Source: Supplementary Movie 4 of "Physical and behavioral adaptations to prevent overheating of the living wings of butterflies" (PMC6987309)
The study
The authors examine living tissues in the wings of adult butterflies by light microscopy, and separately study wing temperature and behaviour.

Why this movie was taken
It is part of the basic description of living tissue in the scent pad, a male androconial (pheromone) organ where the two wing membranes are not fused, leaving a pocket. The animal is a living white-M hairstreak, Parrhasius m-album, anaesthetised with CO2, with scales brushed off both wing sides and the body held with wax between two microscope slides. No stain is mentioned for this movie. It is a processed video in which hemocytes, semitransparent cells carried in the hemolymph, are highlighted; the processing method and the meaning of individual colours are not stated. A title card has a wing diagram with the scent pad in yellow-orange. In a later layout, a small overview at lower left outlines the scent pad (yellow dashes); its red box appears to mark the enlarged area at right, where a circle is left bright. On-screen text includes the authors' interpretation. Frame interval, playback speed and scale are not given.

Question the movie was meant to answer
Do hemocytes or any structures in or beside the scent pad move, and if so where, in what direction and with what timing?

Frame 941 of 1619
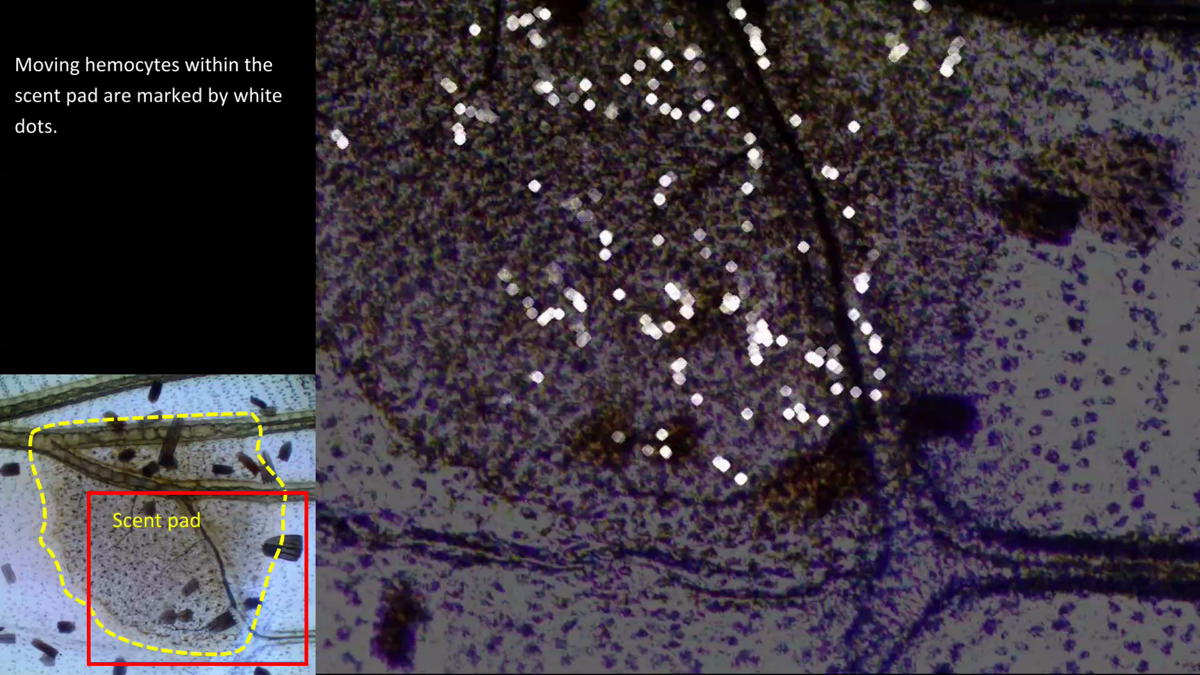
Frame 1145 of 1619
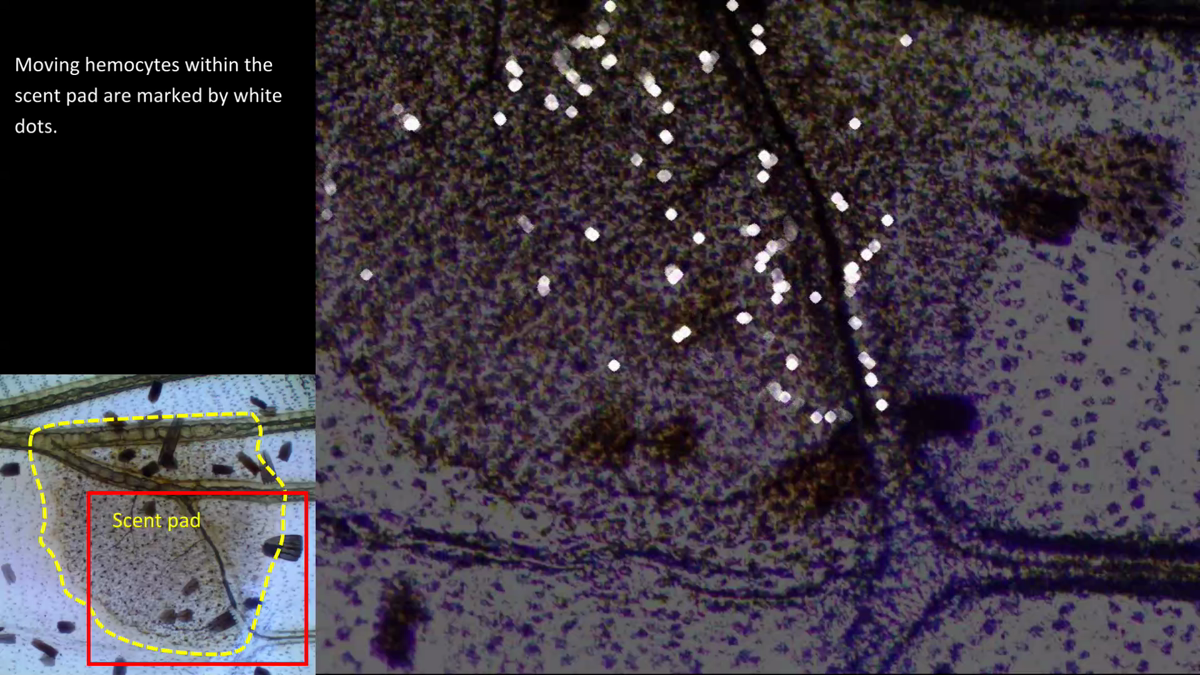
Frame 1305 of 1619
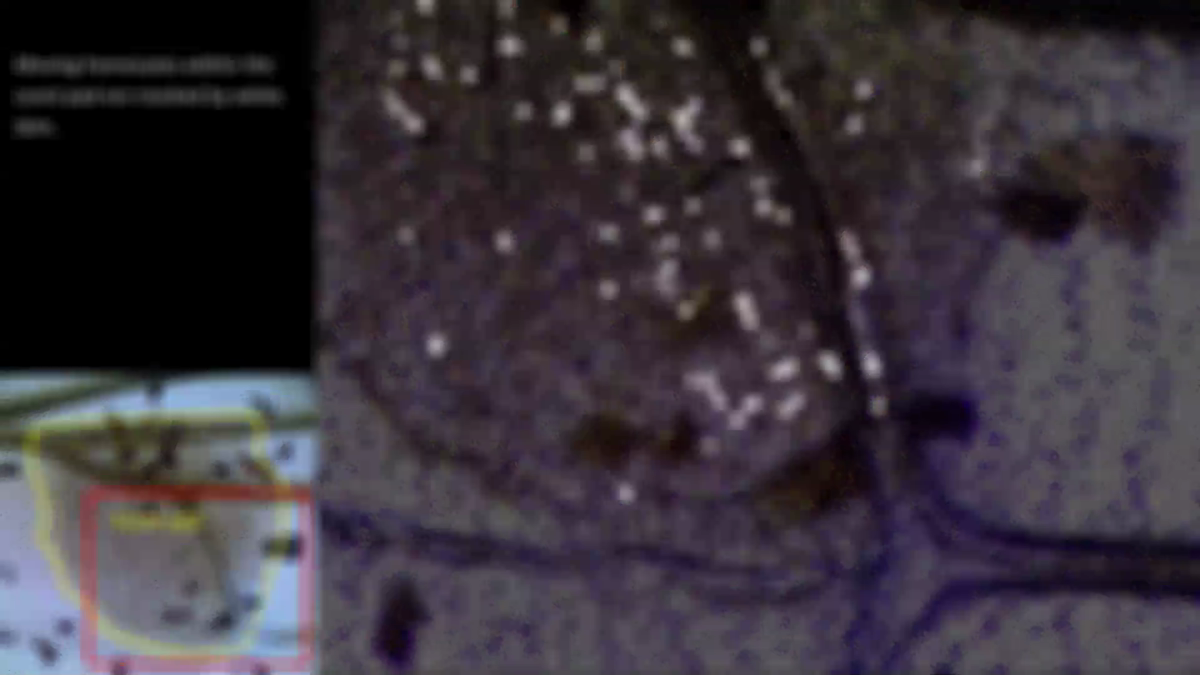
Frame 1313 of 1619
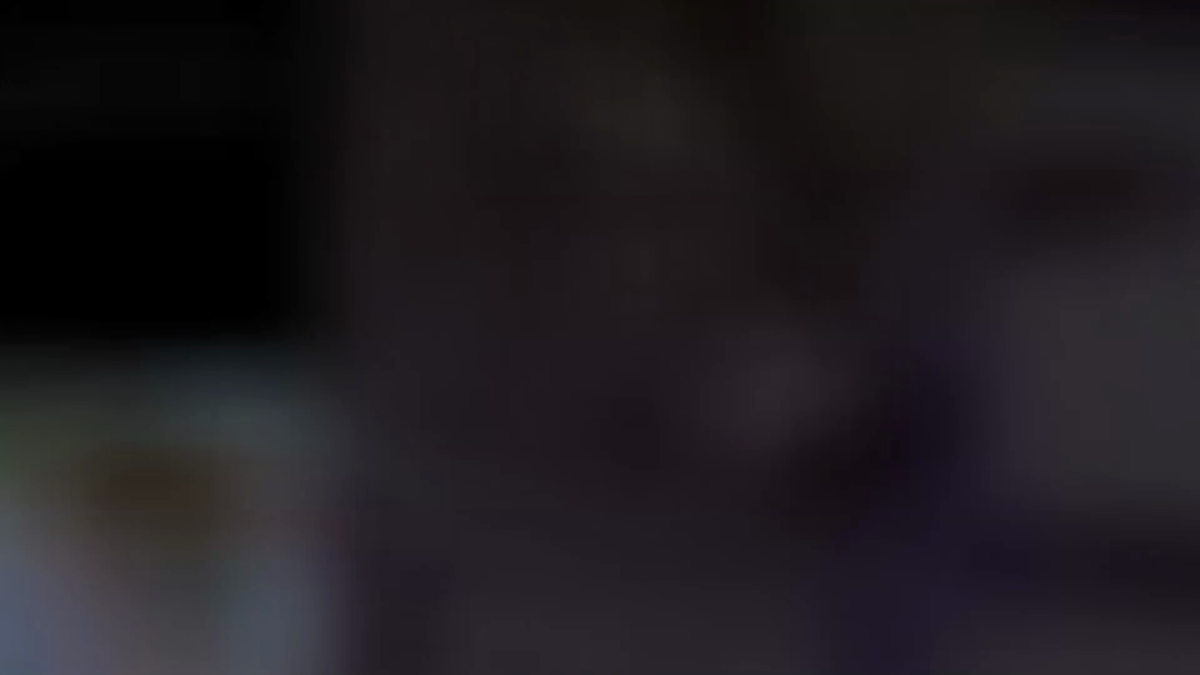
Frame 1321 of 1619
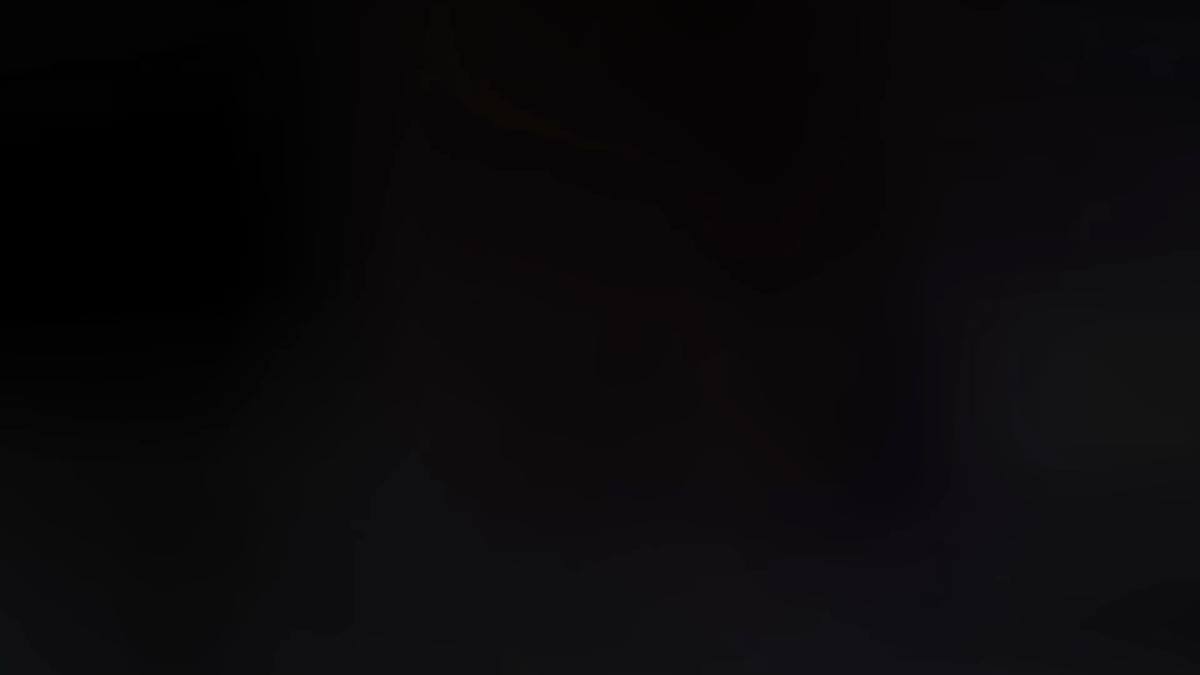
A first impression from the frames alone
Hemocytes move most while the junction tissue is drawn inward, an unexpected phase for simple suction on expansion. The earlier frame-by-frame notes found the same 22–23 frame rhythm in the junction and in hemocyte movement, with more movement during the inward phase. The caption says hemolymph is drawn through the pad. A chamber that sucks while widening should move upstream cells most during outward recoil. Inference: the visible inward motion may be a suspended membrane or muscle being pulled so that a hidden compartment enlarges, as in thoracic wing pumps of other insects where muscle or diaphragm motion enlarges a space; or there may be a delay between wall and fluid. This bears directly on how the pump works.

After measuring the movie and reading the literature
Butterfly scent-pad cells move most as junction narrows
In one hairstreak butterfly's scent pad, blood cells drift toward a beating vein junction in weak pulses that are strongest around the end of the junction's inward stroke (21 of 25 beats had more activity inward than outward), an unexpected timing if the visible widening sucks the cells through.

The scent pad of a male hairstreak is a blood-filled pocket that drains at one corner through a beating vein junction, which the authors call a wing heart and say appears to draw hemolymph through the pad. Pressure, depth and outflow cannot be tested in these movies, so only timing is shown, in one animal. A pump that sucks by widening should move upstream cells most as it widens.

The pixels show otherwise. Movie 5 is the unprocessed version of the same recording, so the wall can be measured without drawn dots. The junction beats every 22.7 frames with a quick inward stroke and slow return, distinct from the 13-frame compression flicker. New hemocyte dots appear at the same rhythm, most often at phase 0.19 (0.16-0.22), near the most inward wall position, and least often late in the return. The modulation is about a quarter of the mean; 21 of 25 beats have more dots inward than outward, 4 do not. So activity peaks around the end of the inward stroke, not at its fastest point.

The marking does not create this. Dots appear in the same 3-frame step as raw change beneath them. With beat-locked tissue motion removed, raw pad change peaks at 0.12-0.16 in 3 of 5 pad areas, and fused membrane shows nothing. The second raw clip gives 0.15-0.19 in two areas and 0.98 in a third; the fourth fails. Against: dots right of the middle are not modulated, and direct displacement correlation gave one weak result in 15, in the outward phase.

Mechanism is inferred. Suction by visible widening would need more than half a beat of delay. The vein beside the junction narrows almost together with it, which argues against simple ejection into that vein. Compliant walls drawn in by low pressure is my leading reading at about 35%, but cells lead the most inward position in the raw clips, which weakens a pure pressure reading. The first reader's hidden enlarging compartment is possible, not shown. An upstream pulse remains open: the dot rhythm is strong near the inlet, and inlet tissue moves at the beat.

A second species has a 24.8-frame dot rhythm, but its wing heart is out of view. The source passages and Fig. 2 give beating and drawing but no phase; Supplementary Fig. 5 was not viewed. Pulsatile flow pulled by thoracic wing hearts is known. Six searches found no phase measurement for a pump within the wing. High-speed imaging at several depths, and a detached wing, would decide.

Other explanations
1. Local active pump with a hidden compartment that enlarges as visible tissue moves in (the first reader's idea), about 25%, untested. For: inward phase, fast stroke, paper's endogenous beat. Against: no second compartment seen, and the adjoining vein narrows at nearly the same time.
2. Pulse from upstream (dorsal vessel or inlet vein), junction passive or entrained, about 25%, inferred. For: dot rhythm strongest near the inlet (0.37-0.39 against 0.13 lower in the upper view); inlet-vein tissue moves about 0.16 px at the beat; dot phase later toward the junction (0.17, 0.24, 0.46; the last p = 0.054). Against: a positive pulse should widen the junction at peak flow unless delayed; in raw clip 2 the area near the junction is early (0.98), not late; the low area of the upper view is earlier than the top (0.41 against 0.54).
3. Simple suction by a widening junction with a wall-to-fluid delay, about 10%. Fastest outward motion is at about 0.4-0.6, peak cell activity at 0.12-0.19, so more than half a beat of delay is needed.
4. Artefact, about 5%. Compression, tissue shake, trail persistence and detection lag were each tested. Residual risk: beat-linked focus change inside the pad that spares the membrane.

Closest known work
PMC6987309 (source; passages and Fig. 2 opened): same animal and movies, reports beat and suction; no phase of flow against wall found. 
PMC10036482 (grasshopper wings; passages opened) is the nearest other paper: thoracic wing hearts pull hemolymph from the wing and flow is pulsatile in much of the wing (0.21-0.81 Hz); it cites a pulsatile thoracic pump in mosquitoes. Same: beat-linked flow pulled from the wing. Left as new: the timing of cell activity against the wall of a pump-like junction inside the wing, in one animal. 
PMC4094452 (cricket ovipositor accessory hearts) and PMC8444497 (Lepidoptera, tidal wing flow): only search openings seen; not opened. 
Aspiration by thoracic wing pumps when muscle enlarges a space is recalled background, not checked in a paper.

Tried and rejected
Plain frame differences in the processed movie: most areas not significant; trails and keyframes blur the phase. 
Displacement correlation of raw cells: drift to the right and downward in pad areas, 1 of 15 phase tests nominally significant (p = 0.048) and in the outward phase, against my reading. It had no positive control for modulation, so it is neither support nor evidence of absence. 
Birth-to-birth displacement: forward steps of a few pixels, too sparse to fold by phase. 
Inlet-vein wall phase: three small patches moving in different directions, so widening or narrowing could not be decided. 
Outgoing-vein cells: 9 dot events, so inlet and outlet timing could not be compared. 
S. caryaevorus wall motion: no clear beat peak in view.

